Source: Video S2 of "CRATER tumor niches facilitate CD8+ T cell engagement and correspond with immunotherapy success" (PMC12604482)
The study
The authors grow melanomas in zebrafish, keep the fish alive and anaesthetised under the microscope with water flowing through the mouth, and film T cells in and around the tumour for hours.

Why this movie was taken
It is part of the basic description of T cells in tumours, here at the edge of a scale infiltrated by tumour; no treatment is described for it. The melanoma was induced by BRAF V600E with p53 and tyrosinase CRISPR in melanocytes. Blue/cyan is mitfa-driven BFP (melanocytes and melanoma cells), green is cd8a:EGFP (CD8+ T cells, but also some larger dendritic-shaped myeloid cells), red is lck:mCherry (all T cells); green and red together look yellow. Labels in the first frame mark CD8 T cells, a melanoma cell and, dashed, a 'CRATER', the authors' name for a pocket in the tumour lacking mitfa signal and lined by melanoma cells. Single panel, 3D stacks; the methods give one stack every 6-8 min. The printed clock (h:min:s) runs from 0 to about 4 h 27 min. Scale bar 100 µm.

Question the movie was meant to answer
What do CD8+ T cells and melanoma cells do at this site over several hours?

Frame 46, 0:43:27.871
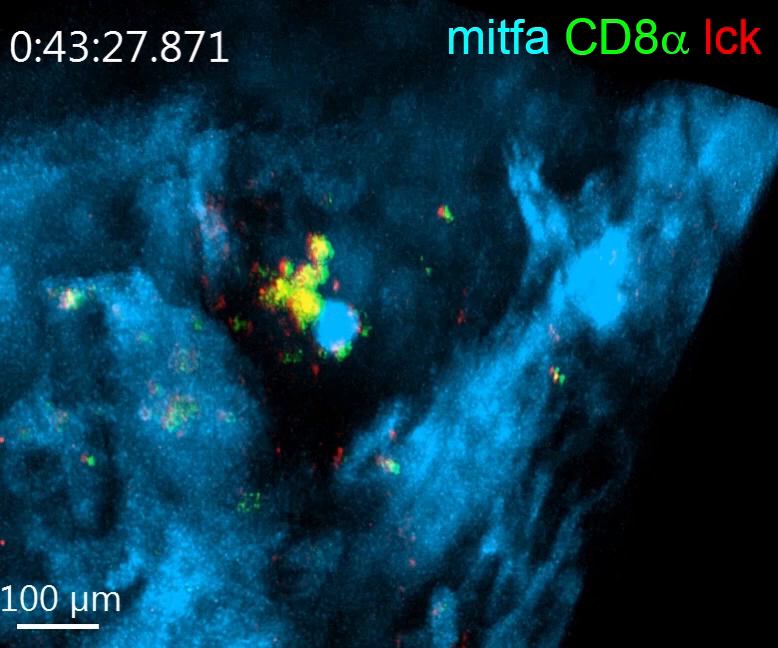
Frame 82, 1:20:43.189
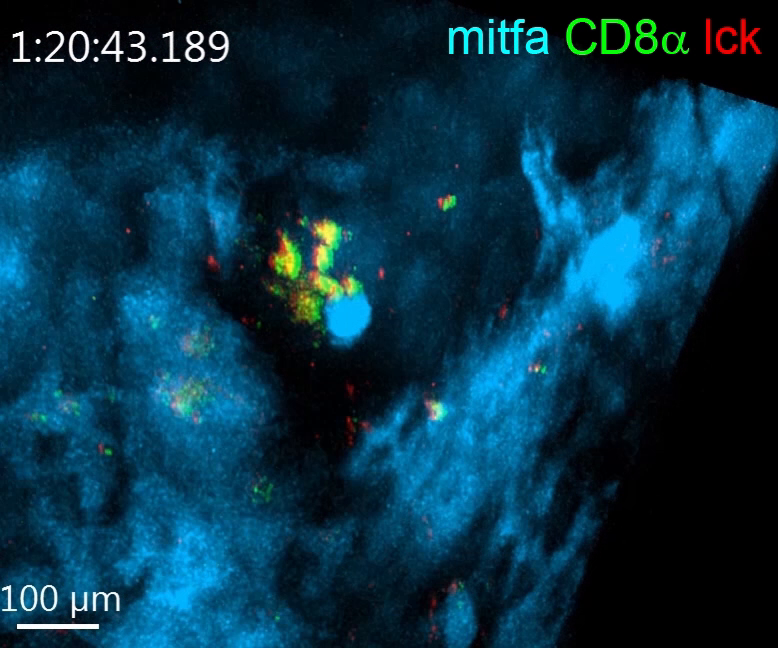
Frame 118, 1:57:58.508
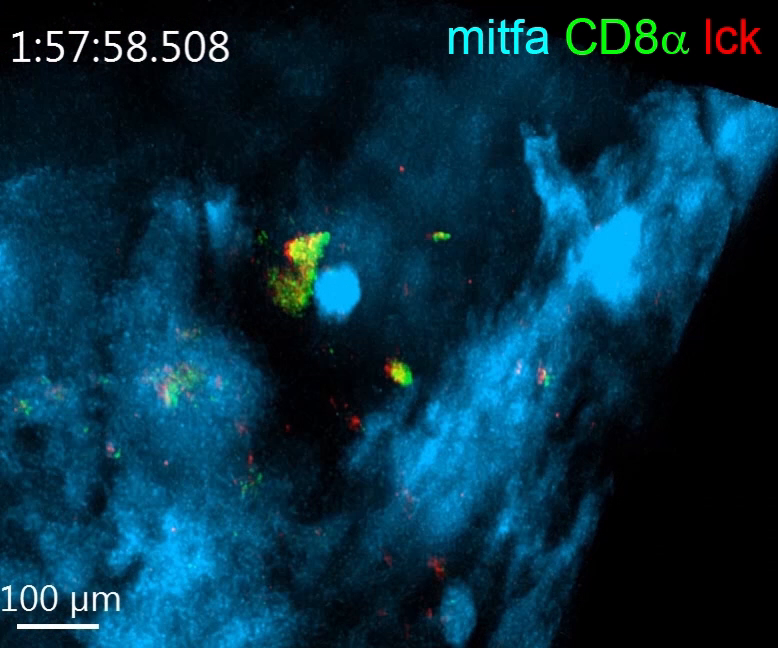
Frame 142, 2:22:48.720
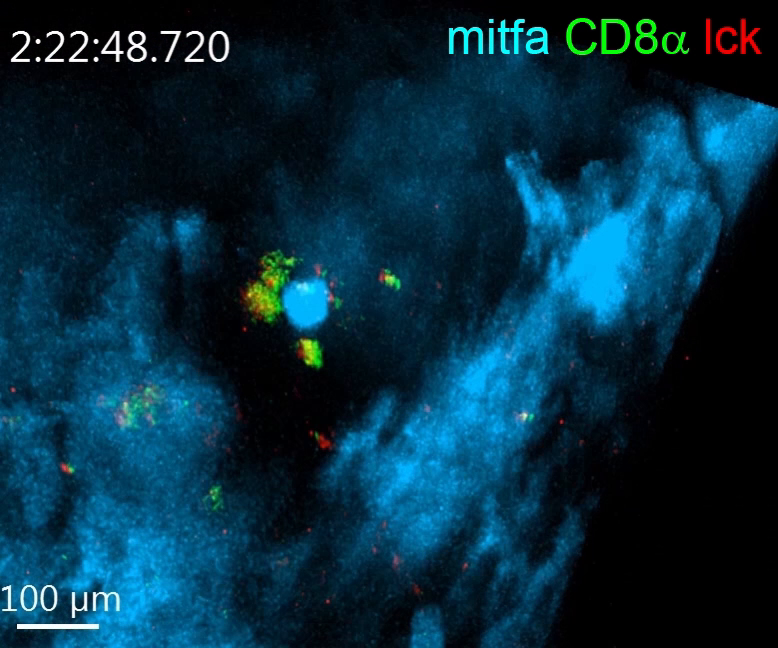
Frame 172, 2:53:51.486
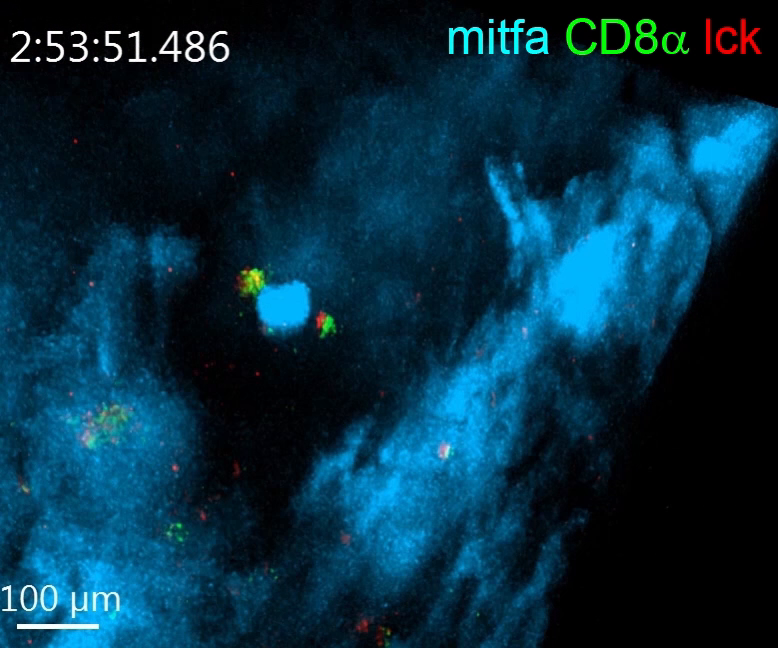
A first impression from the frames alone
Two distant T cells set off toward the same target at about the same time, as the cluster loosens. Seen: the lone T cell beyond the target's uncovered flank keeps almost the same place relative to the tumour mass for about the first hour, then is displaced by about 1:33 and keeps going until it reaches the target near 2:54. On the other side, a T cell that moved slowly in the tumour tongue emerges at about 1:21-1:27 and crosses to the cluster by 2:29. Both departures fall close to the loosening of the main cluster into separate bodies at 1:08-1:27. Established in other systems: engaged CD8+ T cells can recruit others through CCL3 and CCL4. Inference: a common cue released around 1:10-1:30 could have switched both cells from residence to directed migration. With two cells, coincidence is a serious alternative.

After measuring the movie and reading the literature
Two T cells turn toward one tumour cell
In one zebrafish movie, two T cells far apart began closing in on the same tumour cell within roughly half an hour of each other, but a third made the same trip an hour earlier, so a shared starting signal is not shown.

First, what is missing: cause was not tested. There is one movie, one cluster, projections only, no chemokine readout, and the other five movies were viewed but not tracked. The one test of timing available here went partly against the claim.

The movie shows a bright, rounded melanoma cell in a tumour pocket, covered on one side by CD8+ T cells. The first reader proposed that two distant T cells left their places together as this cluster loosened, on a common cue.

The movements are real. After correcting for a tissue drift of about 60 pixels, cell A, beyond the bare flank, is confined from 0:31 to 1:14, then approaches and lies beside the target at 2:54-3:00. Cell B turns out of the tumour strip at 1:14-1:20 and is just under the target at 2:22. Three of three other T-cell tracks without gaps stay slow between 1:08 and 1:27, so the fish simply shifting is unlikely, although one of them made large steps at other times.

"Setting off" is half right. B was already travelling almost straight along the strip; it changed direction. Fitted turning points are 65 minutes for B and 90 for A, with ranges that do not overlap, though first target-directed steps are at most two time points apart. A had also moved nearer in the first 25 minutes.

Of three CD8+ cells followed to the target, one contradicts the cue as a requirement. Cell C, dim and linked by hand, crossed from B's bank between 0:06 and 0:43, about an hour before the loosening. A mobile red object near B did not approach at all. The loosening is itself ambiguous: bright bodies increase to five at 1:08-1:26, yet the outline at a lower threshold merges and tightens, and saturation had already gone.

Chance is enough. Two random onsets in this window fall within 12 minutes in 18% of cases and within 20 minutes in 28%, and the pair was chosen after viewing.

CCL3/CCL4 relay among mouse CTLs is the nearest known result and is not excluded here. What is left as new is a three-cell example in a zebrafish melanoma, without mechanism. The source shows two stills from this movie and reports engagement; I found no analysis of arrivals in the passages read. Its figure and movie scale bars disagree about threefold, so speeds are provisional.

Verdict: the approaches are seen in three cells in one movie; synchrony caused by loosening is not supported.

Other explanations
1) A pulse of a shared cue at 1:05-1:25 (CCL3/CCL4 or other). For: A and B turn from opposite sides just after the bright bodies separate; controls slow; a relay is established in mouse CTLs (PMC7669268). Against: 1 of 3 arrivals came an hour before; B was already motile; A paused and slid sideways; a mobile red object did not approach; the cluster outline tightens rather than spreads; no chemokine measured. About 12%.
2) Changing 3D geometry. For: the target starts to shift relative to tissue at 1:14-1:20, bulk drift reverses near 1:27, cluster and target fade, and only projections are available. Against: A and B move in different directions by far more than registration scatter, and 3 of 3 control tracks stay slow. About 12% as main cause.
3) Tracking or identity error. A and B were linked automatically; C by hand, so C carries more risk, and after 0:43 it cannot be separated safely from cells already on the target. About 6%.
Headings to the target (16 and 10 degrees off) are not evidence, because the cells were selected by arrival.

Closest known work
PMC7669268 (opened, passages): mouse CTLs engaging cognate targets recruit distant CTLs through CCL3/CCL4; even the most distant cells move directionally, near ones first. Same: CD8+ cells converge on a target others already engage. Differs: tumouroids and injected chemokine, population statistics and blocking, no link to cluster loosening. What is left as new is only a three-cell example in an autochthonous zebrafish melanoma, without mechanism. PMC12604482 (source, opened): engagement in CRATERs; arrivals not described in the passages read. Abstracts only: PMC7387409 (T cell mobility in mouse melanoma), PMC6856356 (zebrafish neutrophil clustering and dispersal), PMC8442869 (CCL3/CCL4/XCL1 burst from memory CD8+ cells). Four searches found no paper linking cluster loosening to synchronous departure of distant T cells.

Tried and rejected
Fixed-window phase correlation underestimated drift and was replaced by sequential template matching. Repeated frames: only the padded tail. Bulk drift as the cause of the turns: not supported, from three gap-free control tracks. In a check control E could be followed only through the first window and M only through the second, so they add nothing at the onset. Heading statistic computed but not used. A possible fourth early mover near the tongue tip at 0:12 was not accepted, as the link needs a jump of roughly 66 px in one step.

